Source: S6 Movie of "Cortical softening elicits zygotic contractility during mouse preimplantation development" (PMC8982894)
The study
The authors film the surface of cells from mouse preimplantation embryos at short time intervals and change cell size by fusing or fragmenting cells, to study contractility of the actomyosin cortex.

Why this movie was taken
Isolated 16-cell stage blastomeres from mTmG embryos (fluorescent plasma membrane marker, shown in grey) were treated with Cytochalasin D and aspirated into a narrow pipette. Left, Control: manipulated the same way but did not fragment. Middle, Fragmented Cell: the piece that keeps the nucleus. Right, Fragment: the piece without a nucleus. Top row: spinning disc fluorescence. Bottom row: the segmented cell outline, coloured by local curvature from circles fitted to 10 µm strips; no colour scale is shown in the frames. The printed clock runs from 0 to 600 s, about 5 s per frame. Scale bar 10 µm.

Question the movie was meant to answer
How does the shape of the cell surface behave over time in each of the three, and does it depend on cell size or on having a nucleus?

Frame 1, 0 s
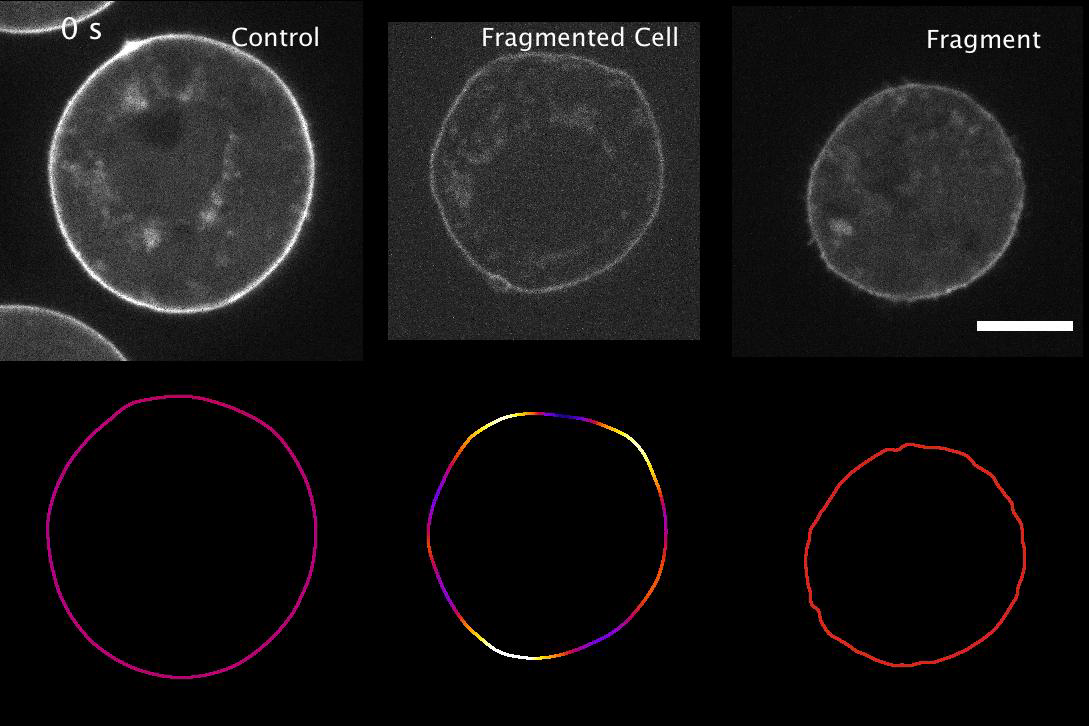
Each of these bodies is a blastomere, or part of one, bounded by a plasma membrane that sits on a thin actomyosin cortex. Myosin II pulls on the actin network to create surface tension, which rounds the cell. Where tension is locally higher, the surface should flatten, while cytoplasmic pressure bulges weaker regions. In other work, isolated mouse blastomeres show periodic waves of contraction travelling around the cortex, with periods of roughly one to a few minutes. Cytochalasin D, which blocks actin filament growth, probably softened the cortex enough for the pipette to split the cell. The comparison asks whether cortical rhythm needs a nucleus or depends on cell size.

The Control is largest, about 28 µm across, and nearly round, with labelled internal membranes surrounding a clear central region, probably the nucleus. The nucleated Fragmented Cell, about 24 µm, has a similar clear region but is already deformed: flatter stretches alternate with tightly curved shoulders, consistent with an uneven cortex. The anucleate Fragment, about 22 µm, is rounded overall and carries fine surface irregularities, perhaps microvilli or small folds. Its uniform curvature colour, like the Control's, does not resolve these, so I would not read it as uniform tension. One frame cannot distinguish travelling waves from static deformation.

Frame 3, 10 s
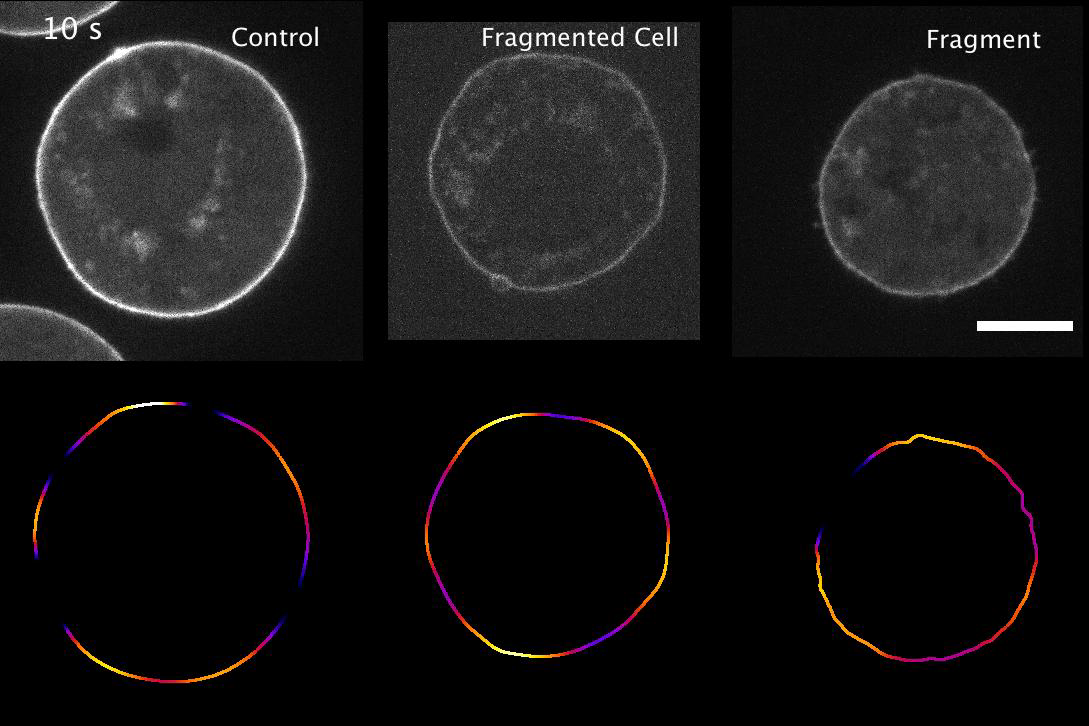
The cortex is already redistributing its pull in the nucleated Fragmented Cell. One shoulder relaxes within 10 s, while the adjacent side flattens and a tighter bend forms just beyond it. Because the cell hardly moves, this is real deformation, probably from local actomyosin contraction as neighbouring cortex yields. It fits a contraction wave travelling around the cell, but a short shift cannot yet separate that from a local pulse.

In the Control and the anucleate Fragment, outline changes are subtler. Both bodies shift about 1 µm as wholes, probably drifting or rolling. The Control flattens slightly beside its most curved region, and one side of the Fragment becomes a little flatter, so small deformations may occur without a nucleus. Correcting my first note, their uniform initial curvature was probably a mapping default, since varied values appear by 5 s with little shape change. The outline gaps are the flattest stretches fading into the background; the membrane there remains continuous.

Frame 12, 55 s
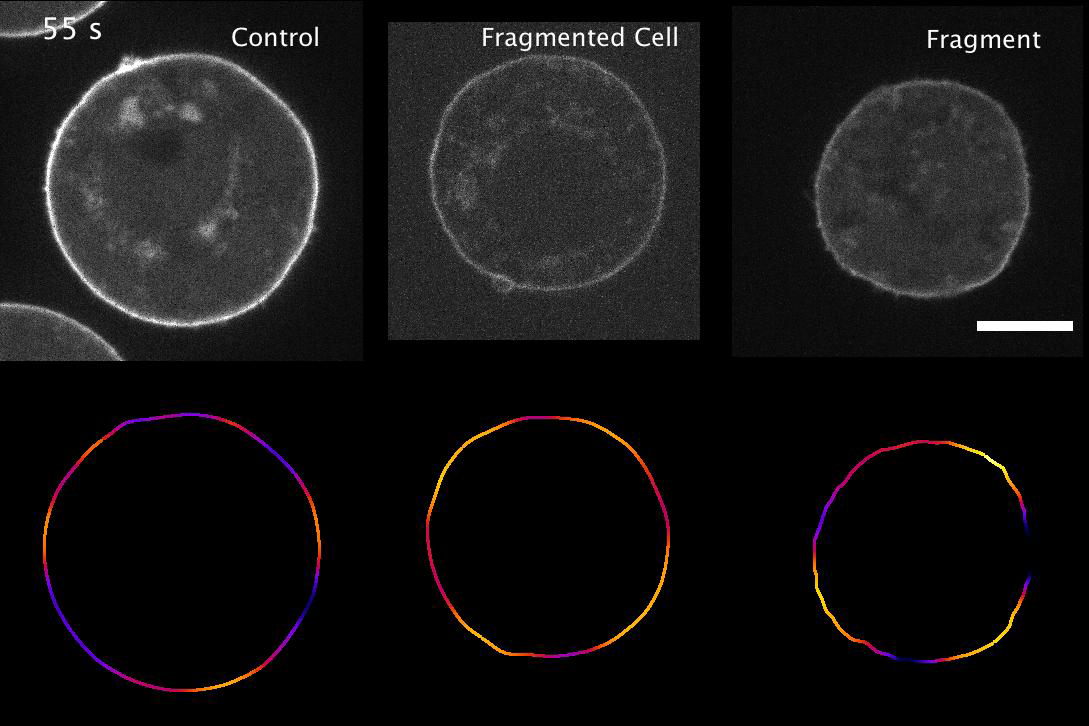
The cortex now goes through a build-up and release in the nucleated Fragmented Cell. Its flank flattens on both sides of a bend that tightens until about 25–30 s, then relaxes, and by 55 s the cell is much rounder with more even curvature. Probably actomyosin contracted on either side while pressure pushed out the softer cortex between, until contraction faded. The bend sharpens almost in place, so this part looks more like a local pulse than the travelling wave I suggested.

The Control better fits propagation: its flat top regains some curvature while the shoulder next to it flattens between 40 and 55 s, though a small surface protrusion nearby and about 1 µm of drift make this tentative.

The anucleate Fragment also deforms clearly. One flat side rounds up by 50 s, while the opposite side flattens beside a tightening shoulder. Cortical shape changes over tens of seconds therefore do not require a nucleus, but repeated cycles are needed to show periodicity.

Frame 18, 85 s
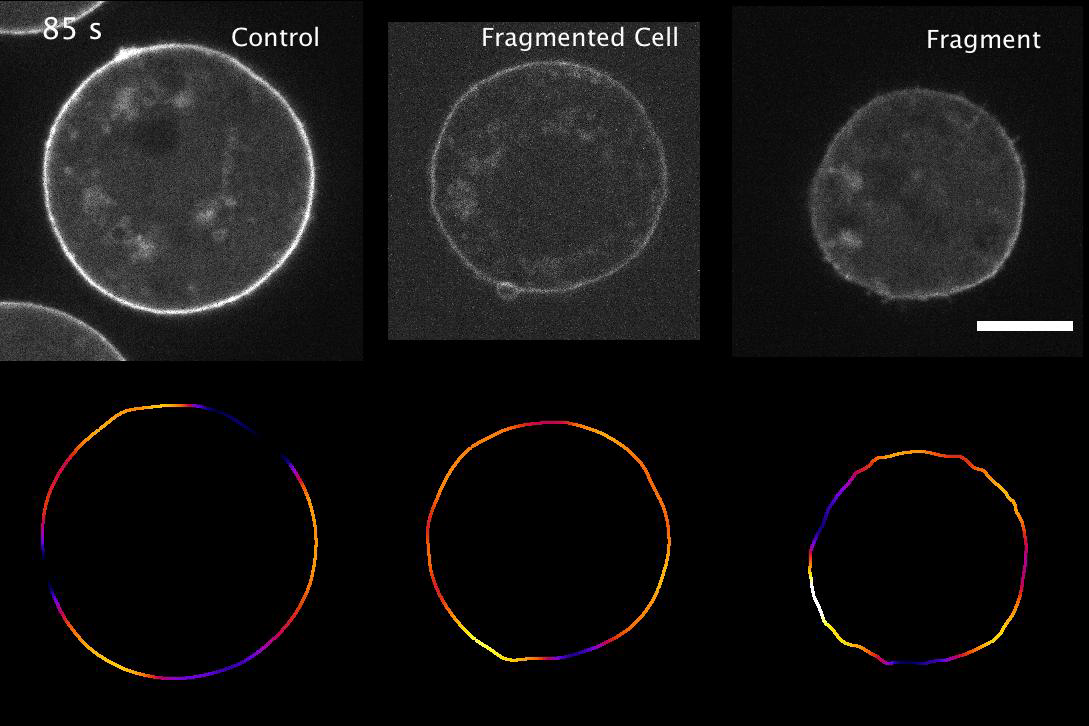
The Control cortex now shows a contraction handing over between neighbouring regions. The shoulder that began flattening by 55 s flattens further through 75-80 s, while the top beside it, flat earlier, rounds up. Actomyosin pull probably strengthens in the shoulder as it fades behind. The shoulder stays almost in place as it deepens, so this could be a wave passing through or two pulses in sequence. The left flank also flattens by 80-85 s as the side below it rounds, a shift in the same rotational sense.

The anucleate Fragment switches sides: its flat flank regains curvature, while the opposite upper flank flattens and the cortex just below bends sharply from about 75 s, probably bulging where it resists pressure least. It thus flattens and releases one region without a nucleus, although its internal membranes change enough that rolling or focal drift may contribute.

The nucleated Fragmented Cell stays nearly round, suggesting a quiet phase after its earlier contraction; its one sharp bend is at a small persistent bleb.

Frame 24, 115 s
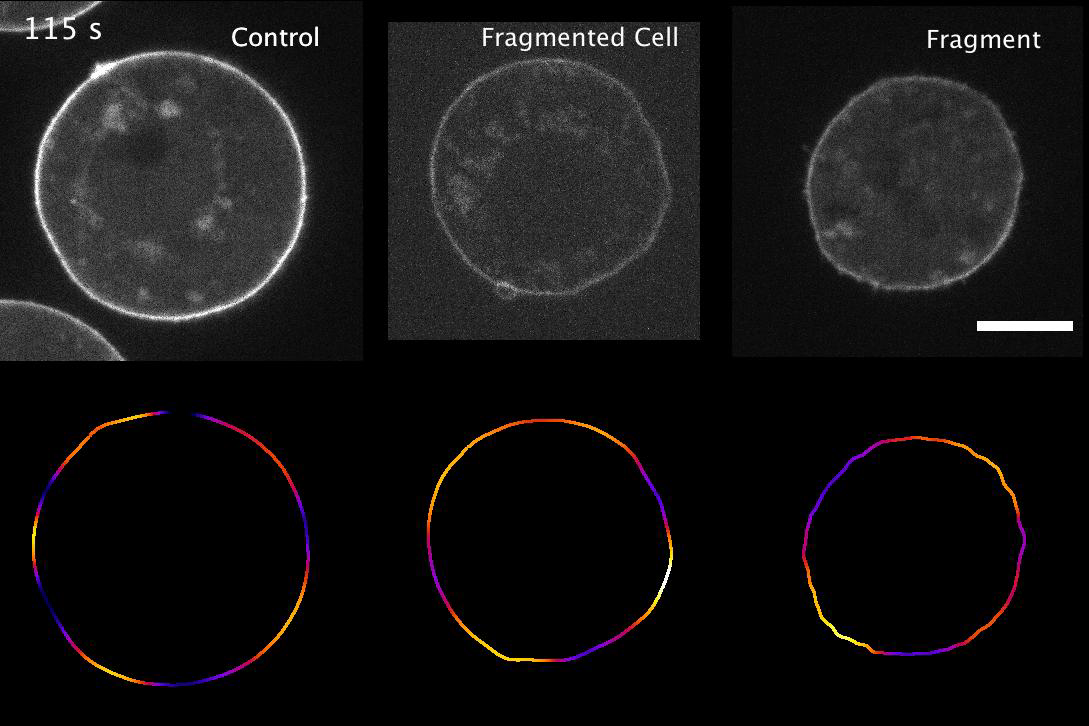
The nucleated Fragmented Cell ends its quiet phase and starts a second contraction. Its upper flank on the side away from the labelled membrane cluster flattens from about 100-105 s, and the cortex just below bends sharply by 110 s and stays bent at 115 s. Actomyosin is probably pulling the flank taut while pressure bulges the weaker cortex beside it. The bend returns where the first one formed, about 85 s after that one was sharpest, in keeping with periods reported elsewhere, though two episodes do not prove a rhythm.

The anucleate Fragment is releasing: its upper flank is flattest around 90-95 s, then regains curvature as the sharp bend below it softens, leaving a milder one farther down. Rolling or focal drift could still contribute.

In the Control, the flat shoulder rounds up as its flattening slides back to the top by 110 s, while the flank below flattens. The opposite flattening slips about 2 µm downward, but the internal membranes turn about 6° the same way, so a roll of the whole cell explains most of that shift. The return from shoulder to top, several micrometres beyond the roll, still makes one unidirectional wave look less likely than several interacting contractile regions.

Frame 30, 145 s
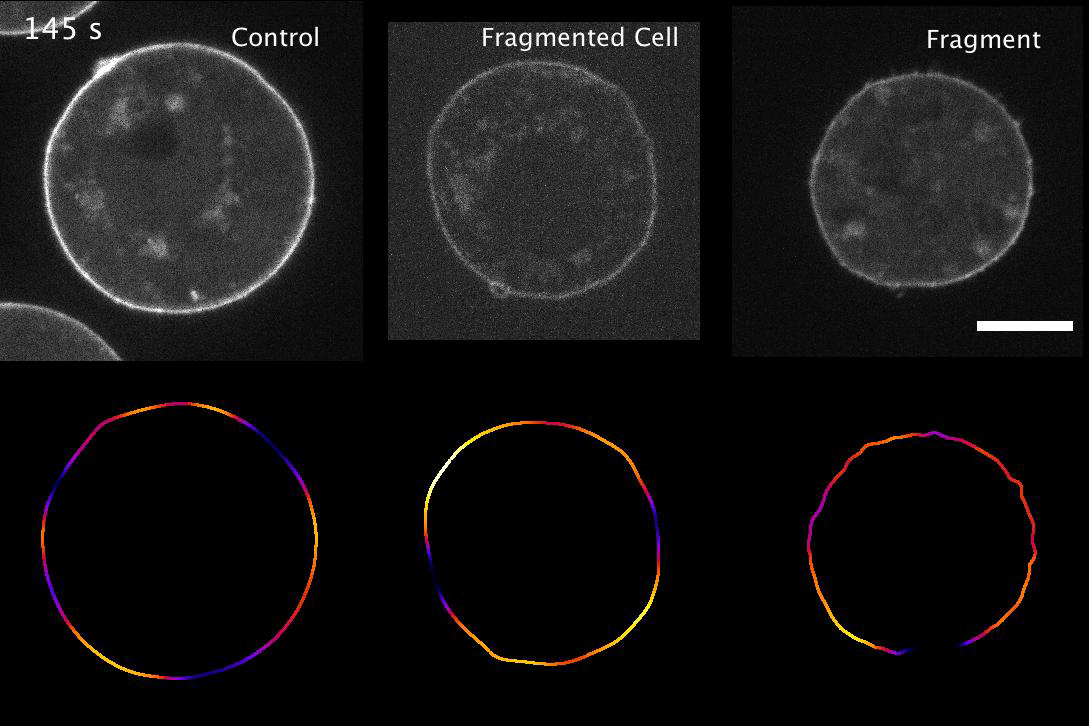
The cortex of the nucleated Fragmented Cell now gives the clearest sign yet of a moving contraction. The bend slides about 2-3 µm around the cell in 30 s and the flattened flank above it follows by 1-2 µm, while the internal membranes turn only about 2°, or 0.4 µm, so rolling explains little. Actomyosin pull is probably fading behind and building ahead. The opposite lower flank flattens at the same time and the cortex above it bends sharply by 140-145 s, so the cell is squeezed from two sides. This contraction probably propagates, unlike the first, which looked more local.

In the anucleate Fragment, the upper flank recovers its curvature while the underside flattens. The bend between them peaks around 120-125 s, then softens. It can therefore start another contraction without a nucleus, though this looks more like a switch of site than smooth travel.

In the Control, the top and then the side flank round up while the cortex between them flattens from 135 s. Flattening could have come from either neighbour, so direction remains unclear.

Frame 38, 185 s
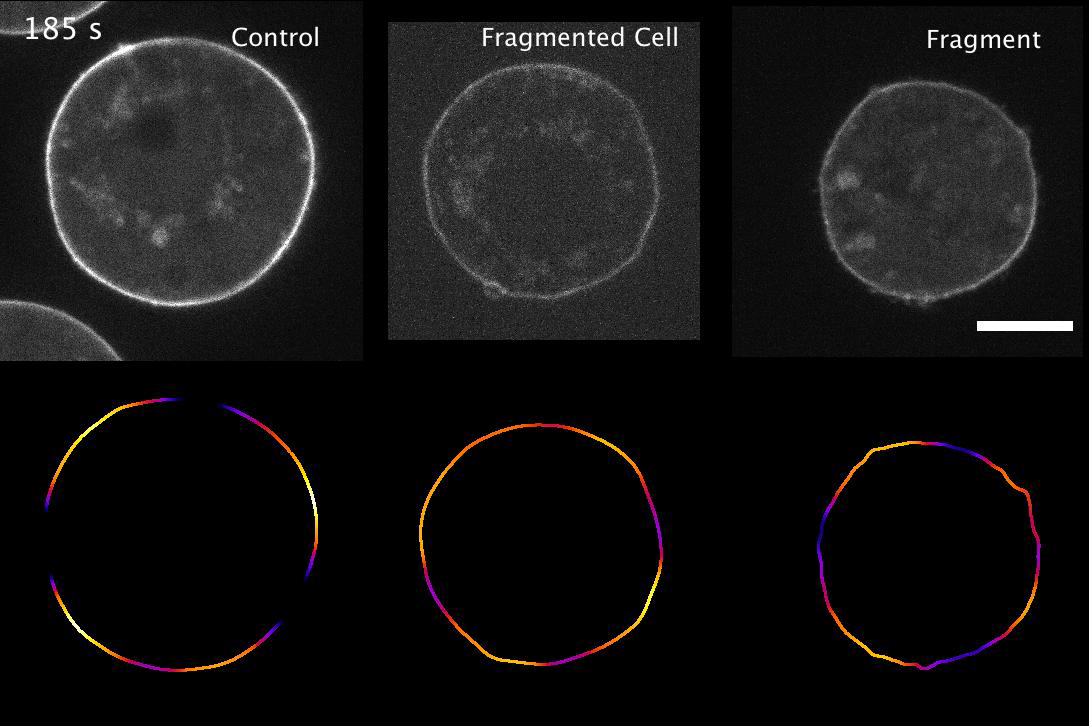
The Control cortex reaches one of its strongest deformations so far, settling into three flattened stretches separated by tightened bends, probably where actomyosin pulls hard and pressure bulges the weaker cortex between. The lower-flank flattening moves up the side by about 160 s and then deepens in place, while the upper flattening shifts to the top, toward the surface protrusion, by 170 s. Both move the same way around the cell, by roughly 8-9 µm, while the internal membranes barely turn. That revives propagation, which I had made less likely, though in steps.

The nucleated Fragmented Cell is most elongated near 150 s, about 8% longer than wide, then releases. Its bend slides a further 3-4 µm in the same direction by 170 s, about 6 µm since 115 s, and its flanks round up, leaving one mild corner. This longer run strengthens the case for a travelling contraction.

In the anucleate Fragment, the lower bend peaks around 150-160 s and softens, and by 180 s another bend forms on the opposite upper side, between flattened regions. However, its internal membranes change markedly from 165 s, so rolling or focal drift may explain part of this switch.

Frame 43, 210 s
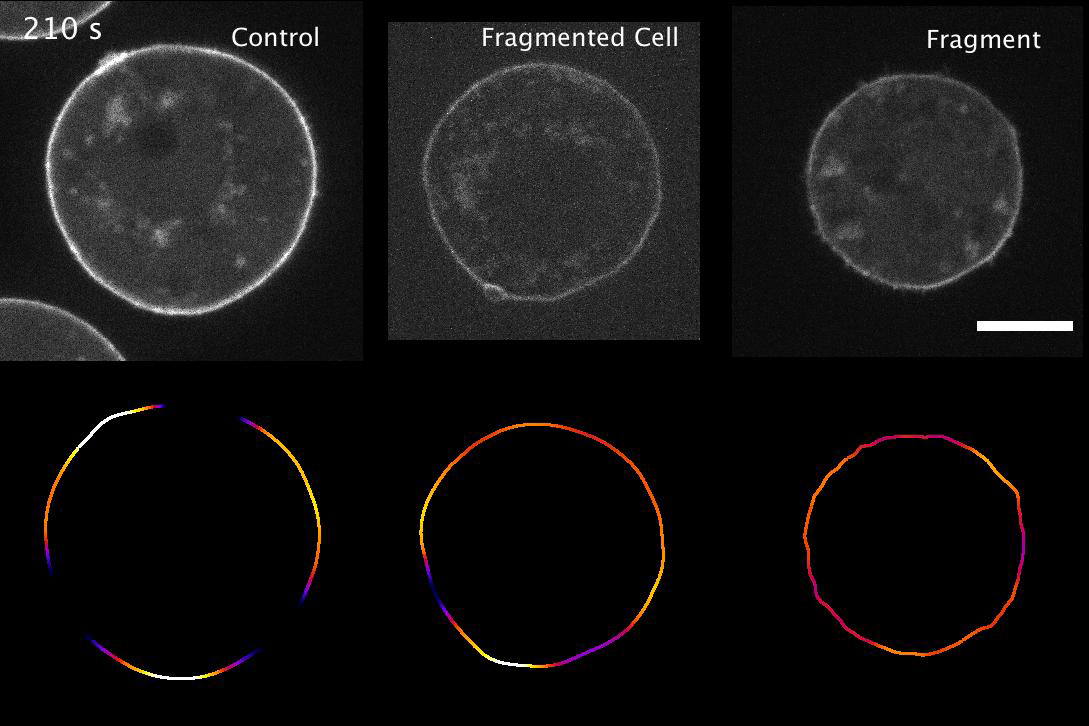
The Control cortex keeps its contraction moving. The flattened left flank travels about 4 µm downward in 25 s, turning the former lower-left bend flat while the cortex it leaves rounds up, so actomyosin pull is probably building ahead and fading behind. The lower-right flattening also shifts toward the bottom, in the opposite sense. The internal membranes do not turn, so neither shift is a roll of the cell. The cortex between them bends sharply, probably bulging where two contracting regions close in. This weakens my suggestion that all the flattenings move the same way. The sharp upper-left curvature partly reflects the surface protrusion.

The nucleated Fragmented Cell begins another contraction at its lower-left flank, which flattens from about 200 s as the cortex above it tightens, while the right flank relaxes. This side also flattened at 140-145 s, so cortex can contract repeatedly at one site.

The anucleate Fragment turns quiet: its flat left flank holds until about 195 s, then releases, leaving fairly even curvature by 210 s. It can therefore relax without a nucleus, although drift and changing internal membranes may contribute.

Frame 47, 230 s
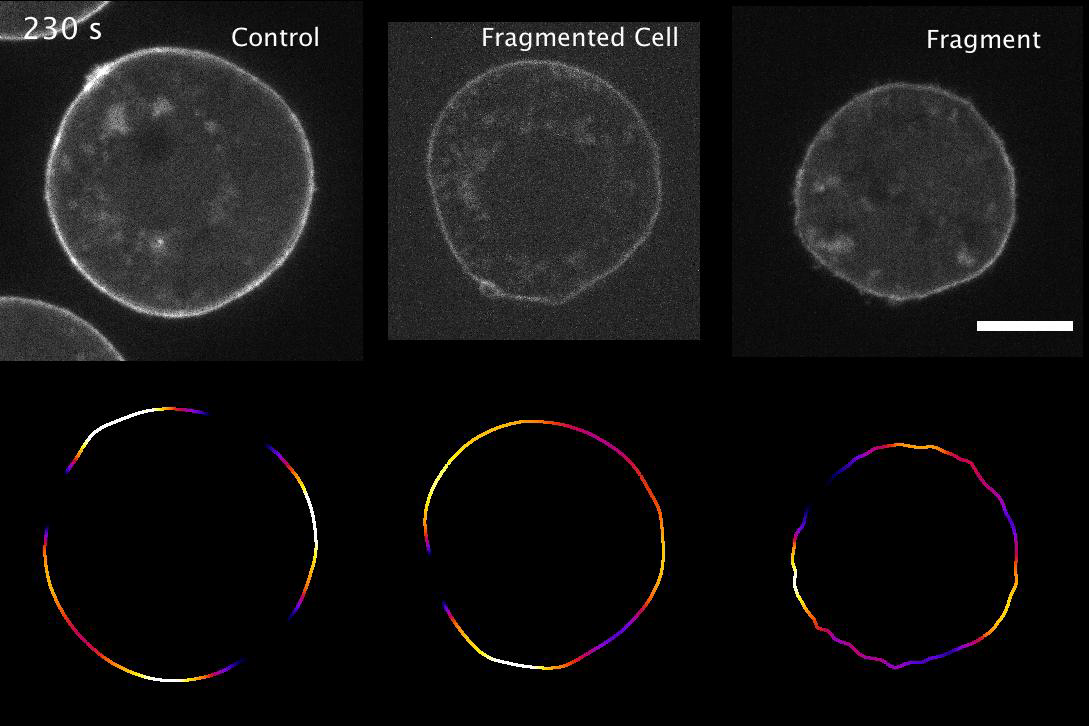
The anucleate Fragment ends its quiet phase with a new contraction. Its upper-left flank flattens steadily from 215 s and is still deepening at 230 s, while the cortex just below tightens into a sharp bend. Both move about 3 µm around the Fragment in the same direction; it drifts about 1.6 µm but its internal membranes do not turn, so actomyosin pull may be spreading as well as strengthening. Rest followed by renewed contraction argues that the repetition needs no nucleus.

The nucleated Fragmented Cell flattens further at its lower-left flank, nearly in place, and its lower-right flank flattens too, squeezing it from two sides and lengthening it by roughly half a micrometre. A corner sharpens at the underside between these pulls from 220 s, probably where pressure bulges the softer cortex; the short membrane between it and the bleb is almost straight, although the 10 µm fit reads that stretch as curved.

In the Control, the lower-left flattening releases by 215-220 s and a new one forms higher, below the protrusion, reversing the earlier downward travel. The top flattening eases, then deepens about 4 µm farther along, as the flank beyond it bends. Direction is therefore not fixed.

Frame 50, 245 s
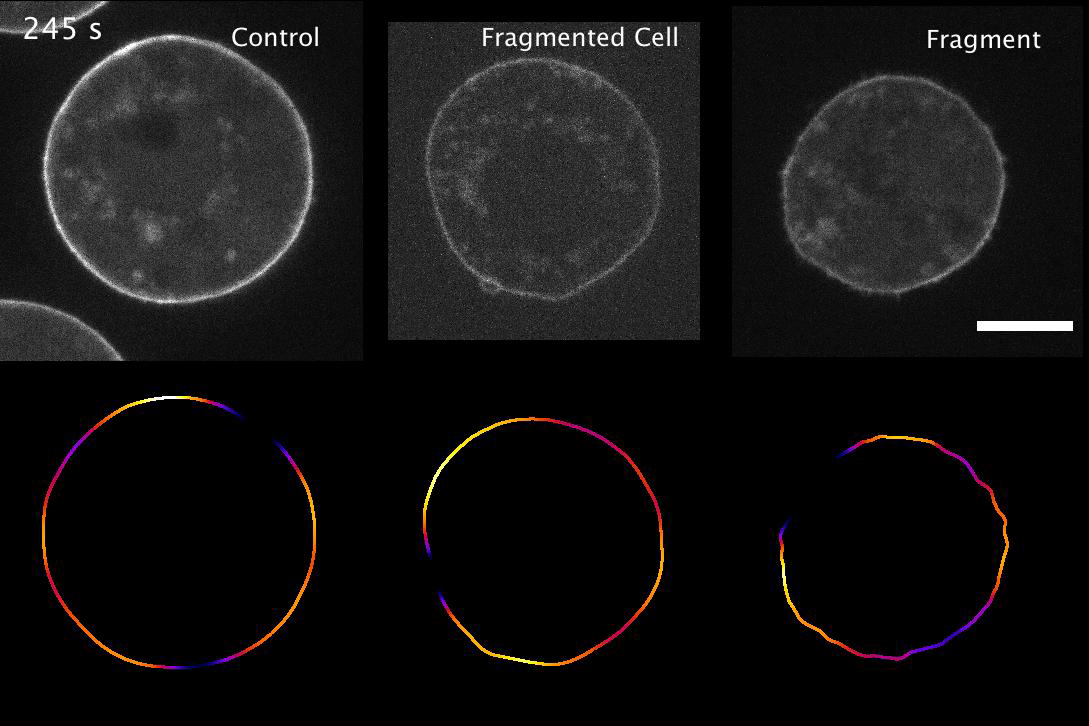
The Control cortex is releasing most of its deformation while the whole cell rolls. The left flank rounds up by 245 s, and the lower-right flattening travels roughly 5-8 µm to the underside while weakening, replacing the bend there. The internal membranes turn about 9° the same way, some 2 µm at the surface, so rolling accounts for part of this travel; the rest fits actomyosin pull moving on as it fades. The top-side flattening narrows but persists. The protrusion leaves the section by 245 s as the cell turns and shifts about 1.2 µm, which probably contributes to the smoother outline, especially at the upper left.

The anucleate Fragment is still contracting: its strongly flattened stretch widens from about 4 to 8 µm, mainly toward the top, while the bend below softens only by 245 s. This looks more like pull recruiting neighbouring cortex than a travelling band, although the Fragment drifts about 1.6 µm.

The nucleated Fragmented Cell holds its lower-left contraction in place for a second half-minute, with the underside bend easing slightly, suggesting a plateau before release.

